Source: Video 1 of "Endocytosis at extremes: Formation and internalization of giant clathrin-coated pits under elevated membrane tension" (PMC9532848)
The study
The authors use live fluorescence imaging, including super-resolved TIRF structured illumination (TIRF-SIM), to follow endocytic clathrin coats in cultured cells and fly embryos, and ask how mechanical load on the plasma membrane affects them.

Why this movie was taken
It shows individual coats in SUM159 human breast cancer cells placed in hypotonic medium, which swells the cells and temporarily raises membrane tension. The cells are genome-edited to express AP2-EGFP; AP2 is a clathrin adaptor, so signal marks clathrin coats near the coverslip. Colour runs from black through orange and yellow to white, presumably with rising intensity. The two panels are separate example regions, with a shared clock at top left (0 to 234 s, 40 frames, about 6 s apart). Scale bar 1 µm.

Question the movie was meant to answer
How do the size, shape, brightness and number of AP2-labelled structures change over time in swollen cells?

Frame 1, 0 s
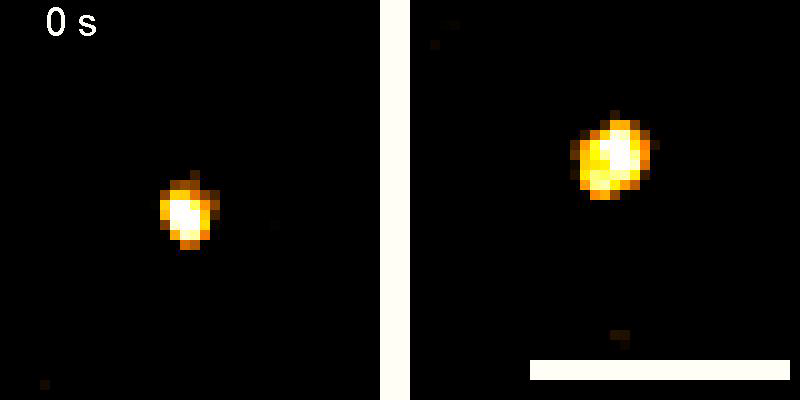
Each bright patch is an AP2-rich site on the adherent plasma membrane of a SUM159 cell, most likely a single clathrin coat. AP2 binds the lipid PI(4,5)P2 and the sorting signals of cargo receptors, and recruits clathrin, which polymerises into a lattice over the inner face of the membrane. In a typical pit, the coat grows and curves the membrane inward, dynamin cuts the neck, and the coat is stripped off within roughly a minute or two, returning AP2 to the cytosol. Curving has to work against membrane tension, which hypotonic swelling raises. In another cell line, swelling stalls coats while they are still flat (PMC5856840); raised tension is also linked to unusually large, long-lived giant coated pits, or GCPs (PMC13522860), the structures this movie is meant to show. So the experiment asks whether coats bend and leave, stall flat, or grow into one oversized coat, perhaps with actin helping.

At 0 s both regions already hold an assembled coat, so their initiation was missed and their ages are unknown. The left coat is compact, about 0.2 by 0.3 µm; the right is a little broader, about 0.3 µm, with AP2 concentrated toward one side. That unevenness could reflect irregular growth, partial curvature or two abutting coats. Neither shows a clear ring, which in TIRF-SIM can mark a domed coat, but saturated centres could hide one. The surrounding membrane is nearly free of AP2 clusters. One frame cannot show whether either coat is stalled.

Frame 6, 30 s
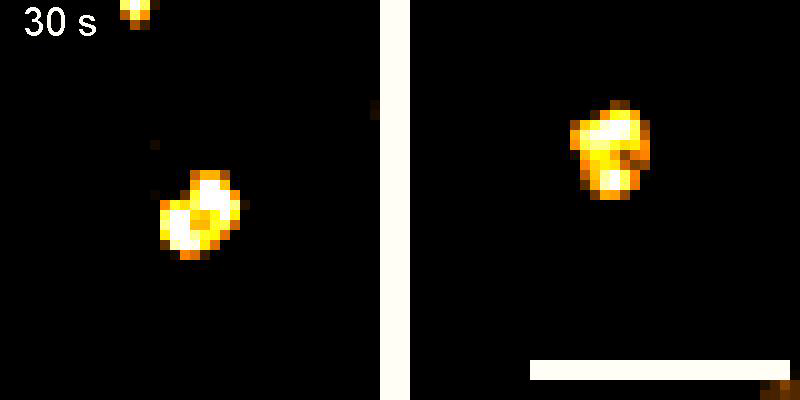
Neither coat finishes a cycle in these 30 s: both persist and gain AP2-coated area, the left one more. From 12 to 24 s the left coat lengthens modestly, then by 30 s it broadens to about 0.3 by 0.35 µm, with two AP2-rich lobes around a dimmer middle. That could be a partial ring, because a coat doming away from the coverslip dims at its top in the evanescent field. The jump within 6 s fits equally well a second coat assembling against the first, so bending is not yet established.

The right coat's footprint grows by roughly a quarter, so it too is still adding lattice. Its AP2 stays uneven, and a notch appears on one side by 30 s; this may be uneven lattice remodelling, though the pattern varies from frame to frame.

Elsewhere, one AP2 cluster appears at the field edge at 18 s and brightens through 30 s, probably a new coat recruiting AP2, so initiation continues. A faint cluster near the left coat vanishes within about 12 s, as abortive assemblies often do. Near the right coat a faint spot lies 0.25–0.3 µm farther along in each frame from 6 to 30 s, either one mobile AP2-bearing structure or a run of very short-lived assemblies.

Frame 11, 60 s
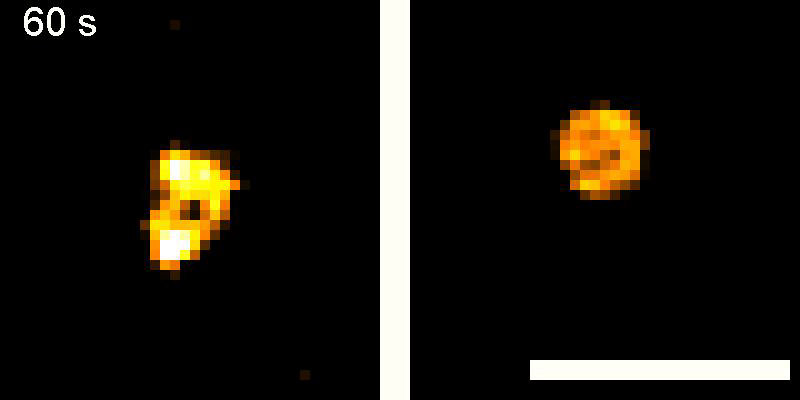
The two coats now diverge: the left one spreads and its centre loses AP2, while the right one loses AP2 without shrinking. The left coat lengthens from about 0.4 µm to nearly 0.5 µm, and the dim middle noted at 30 s deepens from 48 s into a persistent gap, nearly empty by 54 s. AP2 forms an uneven ring, densest at its two ends. A single large pit doming inward could look like this, since the top of a raised dome leaves the evanescent field; two coats growing around bare membrane, or a flat lattice that has lost AP2 from its middle, would fit as well.

The right coat keeps a footprint of about 0.35 µm, becomes rounder and dims steadily. AP2 may be leaving the lattice, or the coat may be rising from the coverslip; some bleaching could contribute. The coat remains visible, so it shows no completed uptake.

The cluster that appeared at 18 s persists until 48 s and is gone by 54 s, so a nearby coat may have turned over in about 30 s, though it lay at the field edge and could have drifted out.

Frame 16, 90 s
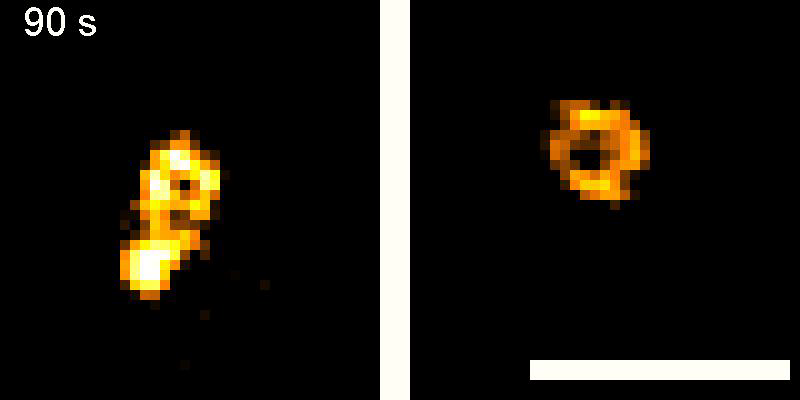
The right coat resolves into a ring, while the left one keeps growing and begins to look like a cluster of coats. On the right, AP2 thins in the middle from 72 s and the centre is nearly empty from 78 s, while the rim keeps or slightly regains signal. Bleaching alone would not hollow the centre selectively. A dome whose top rises from the coverslip would look like this: growing pits elsewhere turn annular because evanescent light fades with height (PMC9054013). Bending of one large coat under load is therefore plausible. A flat lattice with AP2 mainly at its edge is the alternative, though how far AP2 favours the edge of flat lattices is unsettled (PMC13522860). The footprint is near 0.4 µm, with no sign of the base narrowing toward scission.

The left coat lengthens to roughly 0.65 µm. Its gap partly refills at 72–78 s, then reopens. By 90 s a small ring joins, through a narrower waist, an AP2-rich lobe that had dimmed and then brightened. This weakens the single-pit reading and favours abutting coats, or a new one assembling at the edge of a persistent lattice, though the waist is clear only in the last frame. Neither site has disassembled.

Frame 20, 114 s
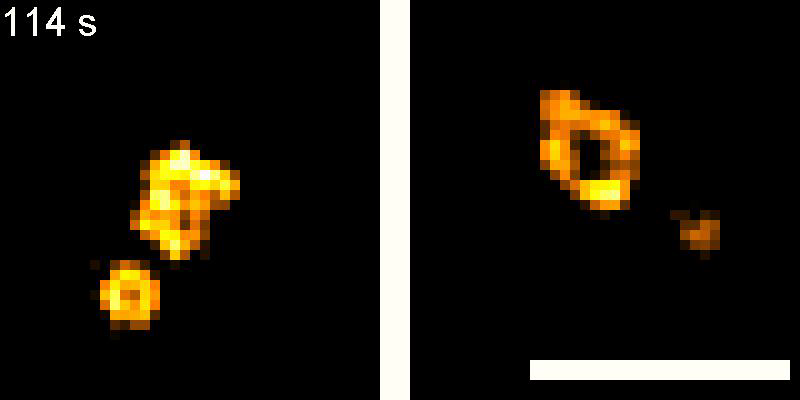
The left site now separates into two AP2-coated units, which supports the earlier reading of abutting coats or a coat growing at the edge of a larger lattice. The AP2-rich lobe fades by 96 s and has a slightly dim centre through 108 s while still joined. By 114 s it is a compact ring of about 0.23 µm, a plausible size for one domed pit, and lies roughly 0.1 µm farther out. Either the connecting lattice came apart or the coat shifted away. The split appears in only one frame and the gap is near the resolution limit. The remaining coat is irregular, with a new arm of AP2 on its far side.

On the right, the ring stretches to about 0.55 µm along its long axis, and its empty centre roughly doubles in area since 90 s. The coat is still growing: its base widens instead of narrowing, so nothing suggests scission is near. That is too broad for an ordinary pit and fits either a giant coat with a raised top or a wide lattice that has lost AP2 from its middle. Beside it, a new cluster, faint at 96–102 s, grows by 114 s, probably a coat initiating in the swollen cell.

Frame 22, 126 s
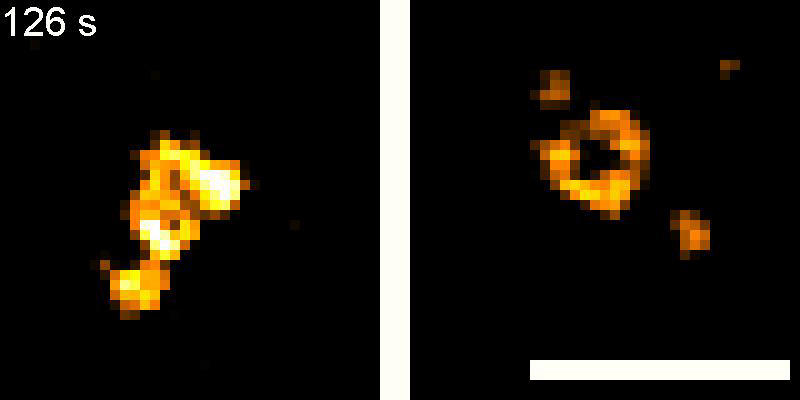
The left site reaches its largest extent so far, a connected AP2 assembly about 0.75 µm long, so the separation at 114 s did not last. A faint AP2 bridge is back at 120 s and stronger at 126 s, while the small unit keeps its roughly 0.23 µm size but loses its clear ring. Abutting coats near the resolution limit still fit best; the ring alone was weak evidence for a domed pit, and no uptake is shown. The larger coat gains AP2 in the arm noted at 114 s, now a dense lobe beside a dim slit, probably lattice growth or another coat assembling at its edge.

On the right, AP2 thins at one corner of the ring, leaving a dim separate patch by 126 s. Part of the earlier stretching was therefore probably this appendage: a lattice fragment or adjoining small coat. The remaining ring is rounder, about 0.4 µm across, and has stayed hollow for nearly 50 s. It is broad for an ordinary pit and not narrowing, but a giant coated pit could look the same. The neighbouring new cluster persists without clear growth.

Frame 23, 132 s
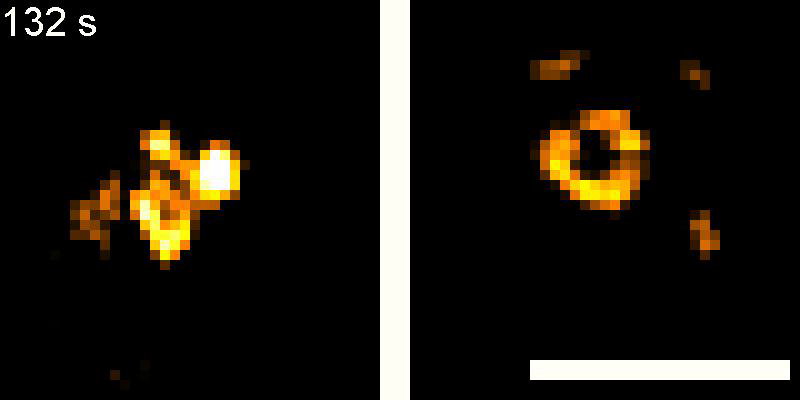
The small unit at the left site is lost within one 6 s interval, leaving no AP2 at its position, while the larger assembly beside it persists. It was still AP2-rich and joined by a bridge at 126 s, so its sudden loss shows it could turn over independently, strengthening the abutting-coats reading despite that bridge. Scission followed by uncoating or movement out of the evanescent field would fit, as would abrupt disassembly; AP2 alone cannot separate them. A dim, irregular AP2 patch appears about 0.3 µm away, beside the larger coat. It may be a new assembly or, less certainly, the displaced remains of that unit.

The larger assembly breaks up its own AP2: its side lobe condenses into a compact, very AP2-rich spot about 0.2 µm across, still weakly linked to a lower ring and an upper cluster. This could be a pit maturing at the lattice edge.

On the right, the hollow coat stays about 0.4 µm wide and its rim fills in where it was thin, with no sign of narrowing. The adjacent patch keeps its dim AP2 signal and lies slightly farther away, just under 0.1 µm.

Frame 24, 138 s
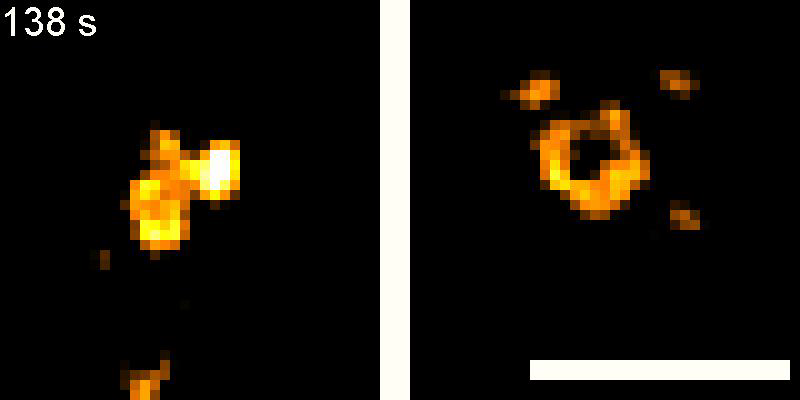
The dense AP2 spot on the left assembly has not detached. It stays compact at about 0.15–0.2 µm, and its link to the larger lattice is now richer in AP2. That keeps a pit maturing at the lattice edge possible, but shows no scission. The ring below it fills in and becomes a nearly even patch, so its hollow centre at 132 s was probably transient AP2 rearrangement rather than a stable dome.

The dim patch beside this assembly is almost gone after one interval, more like an abortive assembly than a coat that had begun to grow. Farther away, AP2 gathers at the field edge, either a new coat or one moving into view.

On the right, the coat still encloses an AP2-poor centre and stays about 0.4 µm wide. AP2 thins along one side of the rim and thickens opposite, suggesting exchange or lattice remodelling without closure. Three small clusters persist around it; one brightens, perhaps recruiting AP2. They shift by about 0.1 µm while the ring stays put, so whole-field drift is unlikely.

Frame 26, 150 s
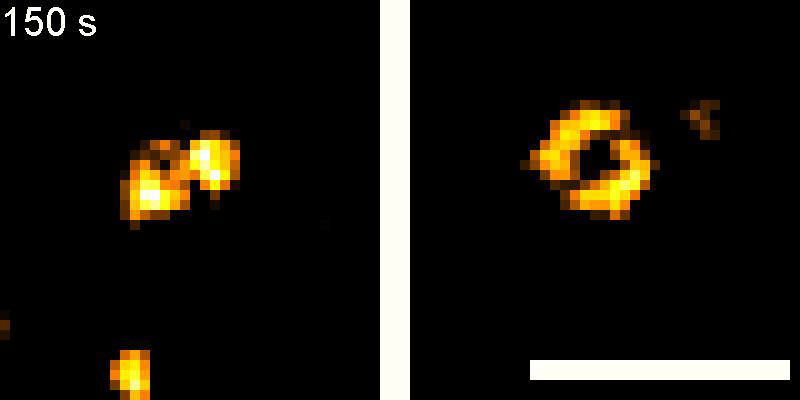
Both large coats persist while AP2 redistributes within them, and the small assemblies around the right one disappear. On the left, the lattice retracts on its upper side and gathers AP2 into two dense units. The upper cluster fades by 144 s, shortening that side from roughly 0.5 to under 0.4 µm, while the lower patch becomes richer in AP2. A small gap opens above it by 150 s. The compact spot broadens slightly and stays attached, so it still shows no scission. The cluster at the field edge strengthens over both intervals, favouring a coat recruiting AP2, though it is partly cut off.

On the right, the rim regains AP2 where it had thinned, closes at 144 s, then becomes two richer arcs. Bleaching cannot explain that gain. Now nearly 0.5 µm across and hollow for over 70 s, it is one broad coat still adding AP2 around its rim, either a giant pit whose raised centre is out of view or a flatter lattice; AP2 alone does not decide. Two of its small neighbours vanish by 150 s and the third fades, so the one that had brightened probably aborted.

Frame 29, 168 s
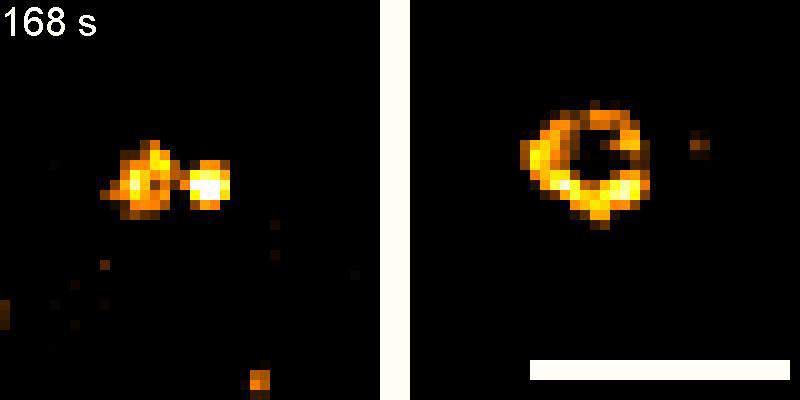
The left assembly concentrates AP2 in its compact side unit while the neighbouring lattice loses some. The side unit is densest at 156 s and by 168 s has rounded up from about 0.2 to under 0.2 µm across. Its connection narrows to a thin, dim bridge. After 36 s in place, this fits a pit maturing at the lattice edge, although a small flat coat would look alike and no scission is seen. The lower dense patch of the larger coat redistributes, leaving a small uneven ring by 168 s, a pattern that has reversed here before.

The cluster at the field edge vanishes between 156 and 162 s while AP2-rich. Abrupt uptake or disassembly is possible, but it was already slipping past the edge. Another cluster appears at 168 s about 0.5 µm along, too far to be assumed the same.

On the right, the rim opens at 156 s, recloses by 162 s and ends richest on its lower side, nearly closed. Its total AP2 rises by about a fifth, so the coat, now about 0.5 µm across and hollow for 90 s, is still growing and not closing toward scission. A giant coated pit or a persistent lattice would both fit. Its dim neighbour flickers without growing.

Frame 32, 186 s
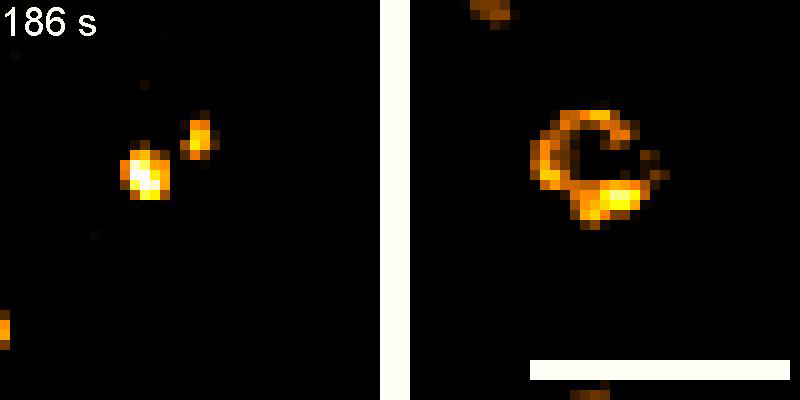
The left assembly loses over a third of its AP2 and is reduced to one dense compact coat with a weak neighbour. The larger coat drops its irregular arms and becomes a small ring about 0.2 µm across at 174 s, which fills with AP2 by 180 s and stays dense. That size suits one pit, so part of the lattice may have disassembled and left a pit behind, although AP2 alone cannot show curvature. The side unit dims abruptly by 174 s, and a weaker cluster then separates, about 0.17 µm from its earlier site, and partly recovers AP2. This could be a remnant moving away, or a new cluster after uptake or disassembly, so the maturing-pit reading remains unproven.

On the right, the coat passes its peak. Its rim is nearly closed and richest in AP2 at 174 s, when its footprint is about twice that at 0 s; it then opens on one side at 180 s and has lost about a third of its AP2 by 186 s, mostly from the open side and the far arc, while the lower part stays dense. Its width remains near 0.5 µm, so the coat is losing AP2 without its base narrowing. Earlier openings reclosed, so this need not be final. Its dim neighbour is gone by 174 s.

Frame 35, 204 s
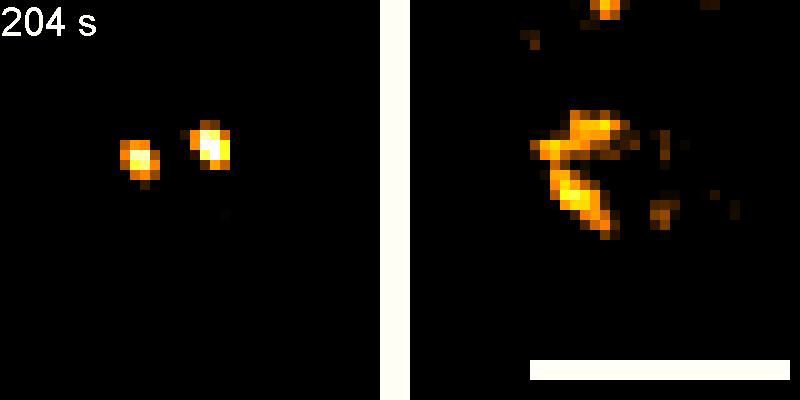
The swollen cell's broad right-hand coat now loses a whole side of its AP2 rim, while the left site settles into two separate compact coats. On the right, the AP2-rich lower part dims by 192 s, the rim partly recloses at 198 s, and by 204 s two arms diverge from one side with bare membrane between them. Faint AP2 specks lie where the missing side had been, and a dim patch sits about 0.15–0.2 µm from the lower arm; these may be fragments of the lost rim or new small assemblies. The open ends move apart, so this is not the even narrowing of one neck. A flat lattice disassembling from one edge would fit, but so would a giant pit breaking up: in the embryo movies of this study, ring-shaped giant coats also open on one side and then fall into small spots.

On the left, the side unit fades at 192 s, then accumulates AP2 strongly to 204 s, so it is more than a dying remnant and is probably a growing coat. Its partner shrinks from about 0.2 to 0.15 µm at 198 s as it loses about half its AP2, and barely recovers by 204 s. They stay nearly 0.3 µm apart. Neither has vanished, so uptake is still not shown.

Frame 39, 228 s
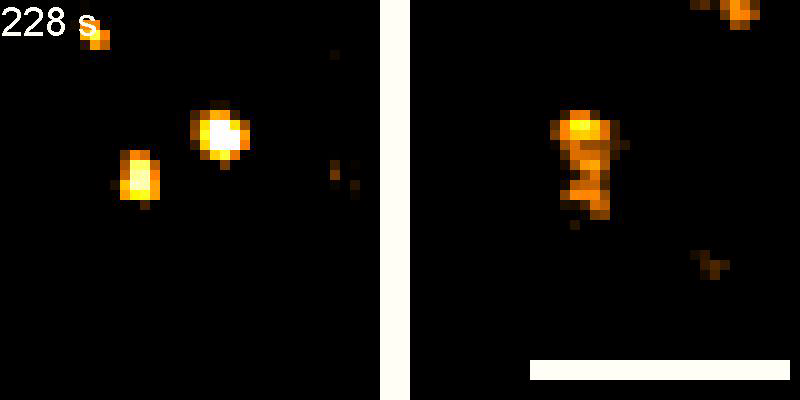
The right-hand coat now collapses inward and loses AP2, while both left coats accumulate it. On the right, the open arms shorten by 210 s, then broaden into two AP2-rich patches at 216–222 s, joined by a dimmer waist. A thin AP2 strand briefly spans the open side but is gone by 228 s, leaving a column about 0.4 µm long and 0.2 µm wide, down from roughly 0.5 by 0.4 µm. The coat is partly disassembled and may be dividing into two smaller ones, but they have not separated. The detached patch moves about 0.25 µm farther away, brightens once, then fades, so it did not grow into a stable coat.

On the left, the richer coat dips at 216 s, then rounds up to about 0.2 µm and is richest in AP2 at 228 s. Its partner lengthens and moves slightly away, confirming two independent units. New clusters gain AP2 at the field edge in both regions, faint at 210 s and clearer by 222–228 s, probably newly forming coats or ones moving into view, so recruitment continues while the large coat dissolves. Neither main site has cleared in nearly four minutes, longer than a typical pit's lifetime, but without a pre-swelling record tension cannot be blamed from this alone.

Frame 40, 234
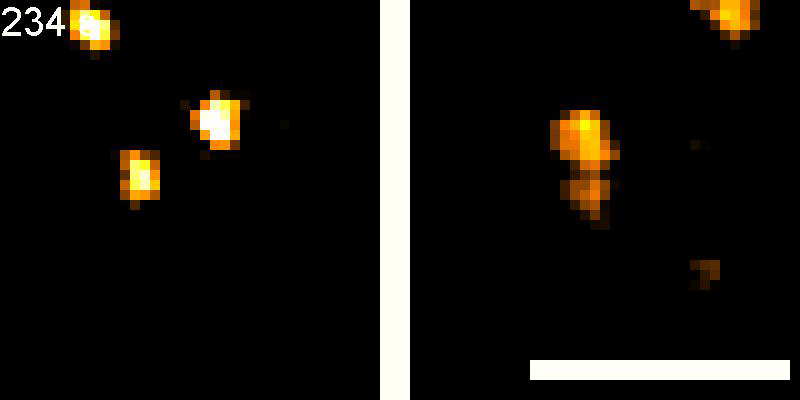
The remaining right-hand coat becomes lopsided: its upper patch holds its AP2 and fills in to about 0.25 µm across, while the lower one loses about a quarter and stays attached through a narrow waist. The upper patch now carries roughly three quarters of what is left. This strengthens the idea that the broad coat is breaking into smaller ones, with the lower part probably disassembling, but separation is not complete and AP2 cannot show whether the upper coat is curving. Little AP2 need have passed between them. The detached patch stays faint.

On the left, the two coats remain AP2-rich and independent. The richer one shifts by only about 0.05 µm and its partner barely changes, so neither shows scission or uncoating. The edge clusters in both regions roughly double their AP2 in this one interval, as growing coats or ones moving into view would; the clock lettering overlaps the left one.

By the end, AP2 recruitment continues at new sites while the large right-hand coat dissolves. AP2 has occupied both main sites throughout, but without a pre-swelling record this persistence cannot be assigned to tension.

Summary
AP2 binds PI(4,5)P2 and cargo receptors on the plasma membrane and recruits clathrin. The lattice must then bend the membrane against tension, normally ending in dynamin scission and uncoating. In these swollen SUM159 cells, AP2 occupied both main sites for the full 234 s, as a large coat formed at each and then broke down.

The left site grew from one compact coat to an assembly about 0.75 µm long by 126 s, probably several abutting coats. One unit vanished between 126 and 132 s. An AP2-rich spot condensed on another side, while the larger lattice shrank to a compact coat by 180 s. The site ended as two independent coats.

The right coat dimmed, hollowed by 78 s and widened to about 0.5 µm, doubling its footprint by 174 s. Its rim opened and refilled several times, lost a side by 204 s, then collapsed into two joined patches. Small clusters appeared and mostly disappeared nearby, and new ones were growing at the field edge of both regions at the end. No scission was demonstrated.

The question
The movie answers this partly. Both coats grow and then dissolve, on different schedules. The left assembly enlarges and gains AP2 from 0 to 126 s (at least threefold; bright centres are saturated), then loses about three quarters of it and separates by 180 s. The right coat goes from filled (0 s) to ring (78–174 s, richest at 174 s) to open rim (186–204 s) to a shrunken pair (234 s), losing about 60% of its AP2 after 174 s. Local recovery and bright new clusters at the end mean bleaching cannot explain this. The number rises from one main coat per region to two separate left coats and one incompletely divided right one, plus edge clusters. This matches the authors' description of GCPs, giant coated pits, forming and dissolving. With two selected examples, no pre-swelling record and no curvature measurement, the movie alone cannot attribute these changes to tension or show how far either coat is bent.

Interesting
First, the right coat stayed hollow for about two minutes while it widened. A giant dome whose top leaves the evanescent field would look like this, since growing pits elsewhere turn annular that way (PMC9054013); a flat lattice with AP2 mainly at its edge is the alternative, and swelling does leave more flat coats in another cell line (PMC5856840). I lean slightly to a dome, with low confidence. Polarised TIRF, clathrin co-imaging and correlative electron microscopy would separate them.

Second, both broad assemblies gave way to compact coats (left by 180 s, right by 234 s). The right ring opened on one side and then shrank into pieces, as ring-shaped giant coats do in the study's embryo movies, so large coats may divide into pit-sized units. The shape change is clear; what divides them, perhaps actin, is a guess. Dynamin and actin markers with Arp2/3 inhibition would test it.

Third, the left side unit dimmed abruptly by 174 s, yet AP2 built up near that position again by 204 s. This may be a coat hotspot reused after uptake, or one coat fluctuating; confidence is low. Faster imaging with dynamin, auxilin and a pH-sensitive cargo, before and after swelling, would distinguish them.

